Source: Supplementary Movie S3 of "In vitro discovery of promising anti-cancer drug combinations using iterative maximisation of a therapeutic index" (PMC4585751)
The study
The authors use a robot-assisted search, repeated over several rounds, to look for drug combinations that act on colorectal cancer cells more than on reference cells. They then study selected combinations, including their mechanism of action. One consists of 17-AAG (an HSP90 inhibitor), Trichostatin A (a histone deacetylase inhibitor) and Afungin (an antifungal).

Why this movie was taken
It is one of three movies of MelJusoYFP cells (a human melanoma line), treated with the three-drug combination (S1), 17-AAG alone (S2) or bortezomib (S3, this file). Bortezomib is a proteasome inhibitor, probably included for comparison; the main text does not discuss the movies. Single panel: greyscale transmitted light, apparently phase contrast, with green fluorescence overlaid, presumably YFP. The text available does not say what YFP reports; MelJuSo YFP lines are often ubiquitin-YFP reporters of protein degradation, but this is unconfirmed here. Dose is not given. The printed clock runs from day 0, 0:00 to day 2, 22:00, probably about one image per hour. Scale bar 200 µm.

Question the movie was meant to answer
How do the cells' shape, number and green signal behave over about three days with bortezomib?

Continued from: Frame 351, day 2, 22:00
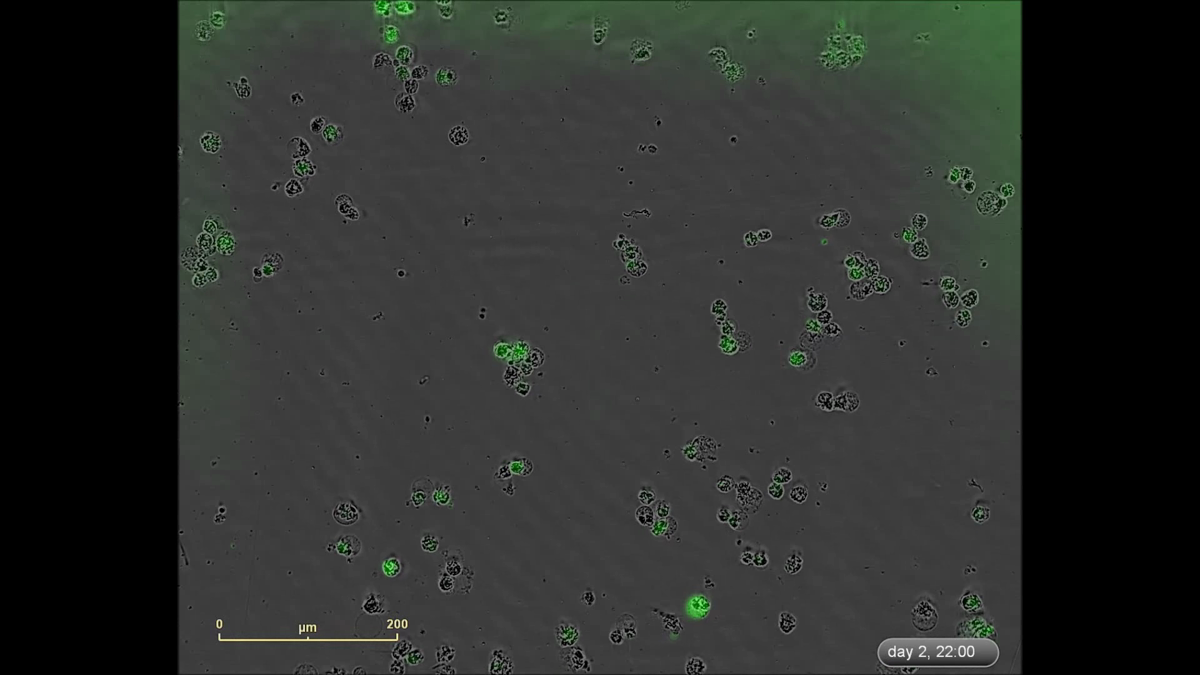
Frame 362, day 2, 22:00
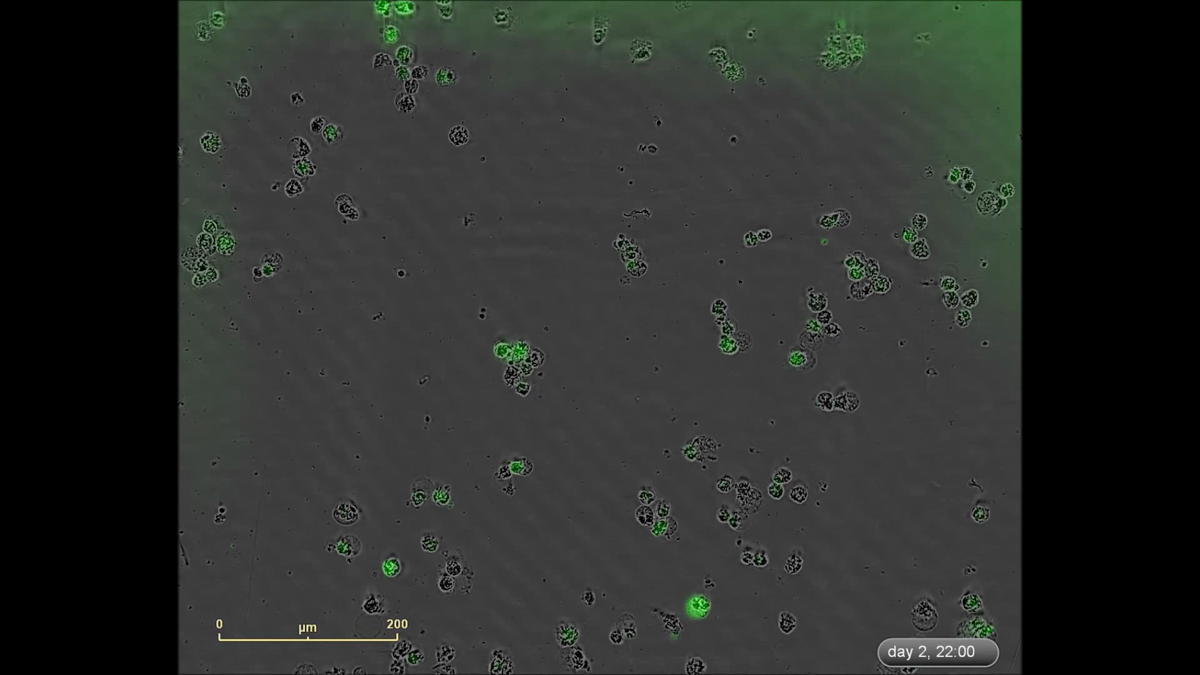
The melanoma cells show no change, and the printed clock still reads day 2, 22:00, so this is most likely the last image held on screen. No biological time has passed, and the stillness cannot count as further evidence that the cells are dead or stable. The endpoint therefore rests on the preceding hours: rounded granular corpses remain in place, many beside empty balloons, and none has respread. Modest YFP in the granular bodies is still best explained by trapped or aggregated reporter. The bright round cell near the bottom probably still has a sealed membrane, but its fate after this point is unknown.

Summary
Proteasomes normally destroy ubiquitin-tagged proteins; bortezomib blocks mainly their chymotrypsin-like site. At clock zero most of these melanoma cells are spread and YFP varies, already above the near-dark companion movies, so the drug has probably begun to act. By two hours most are brighter while still attached and moving, as expected of a degradation reporter: in a published MelJuSo line, ubiquitin-G76V-YFP is undetectable until the proteasome is inhibited (PMC3507821). From about six hours the cells contract and round up, probably because proteotoxic stress undermines adhesion and triggers apoptosis, with mitotic arrest possible in some. A few are blebbing or fragmenting by eight hours, and the last clear spindles in view are lost by about twenty.

A first large balloon appears where an unlabelled cell had been spread by six hours. From about twelve, labelled cells swell smooth balloons and then, one by one, lose YFP, probably by secondary necrosis. Leakage dominates by twenty-two hours and slows after about fourteen hours on day 1, as few sealed cells remain. From then to day 2, 22:00, granular corpses and empty balloons persist with only occasional late failures. No cell is seen to recover spread shape after the balloon stage begins.

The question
The movie answers the descriptive question mostly clearly. Shape goes from spread (0:00) through mixed rounding (10:00) and ballooning (day 1, 0:00) to granular remains (day 1, 18:06 and day 2, 22:00). Strong YFP covers about 1.4% of the field at 0:00 and nearly 9% at 10:00, falls cell by cell on day 1, and ends at 0.3% as weak residues plus a few bright cells. Attached, spread cells fall to essentially none.

In the companion movies (17-AAG alone, or the three-drug mix) almost no cell lights up and some stay spread to the end. The YFP rise and complete loss of spreading are therefore not simply due to imaging, although display scales may differ.

Number is answered only partly. Corpses stay in place, so death does not empty the field; balloons confuse counting, the field shifts, and a few early divisions are possible but unproven. The movie does not establish mechanism or drug specificity: it has no untreated control, known dose, confirmed reporter or caspase marker.

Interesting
Balloons fill with YFP beside a granular body, then empty, often keeping their outline (day 1, 0:00). One stays full for about 28 hours. Water entry may precede protein leakage through pores. The sequence is well supported, the mechanism uncertain. Test with propidium iodide, a caspase-3 sensor, and gasdermin E or NINJ1 knockout.

Granular bodies keep modest YFP for more than a day after neighbouring balloons empty (day 1, 18:06 to day 2, 22:00). Reporter may be trapped or aggregated, perhaps promoted by proteasome block. I am fairly sure of the retention, unsure of its cause; autofluorescence is unlikely, since unlabelled corpses stay dark. Test with photobleaching recovery and detergent extraction.

Leakage timing varies from under a day to beyond the movie's end, even among touching cells, and some cells without visible YFP die early. Differences in drug uptake, cell-cycle stage or death-protein levels could contribute. The spread is clear, its cause a guess. Test by tracking lineages with cell-cycle and caspase reporters, and by comparing parental cells to see whether the reporter alters sensitivity.

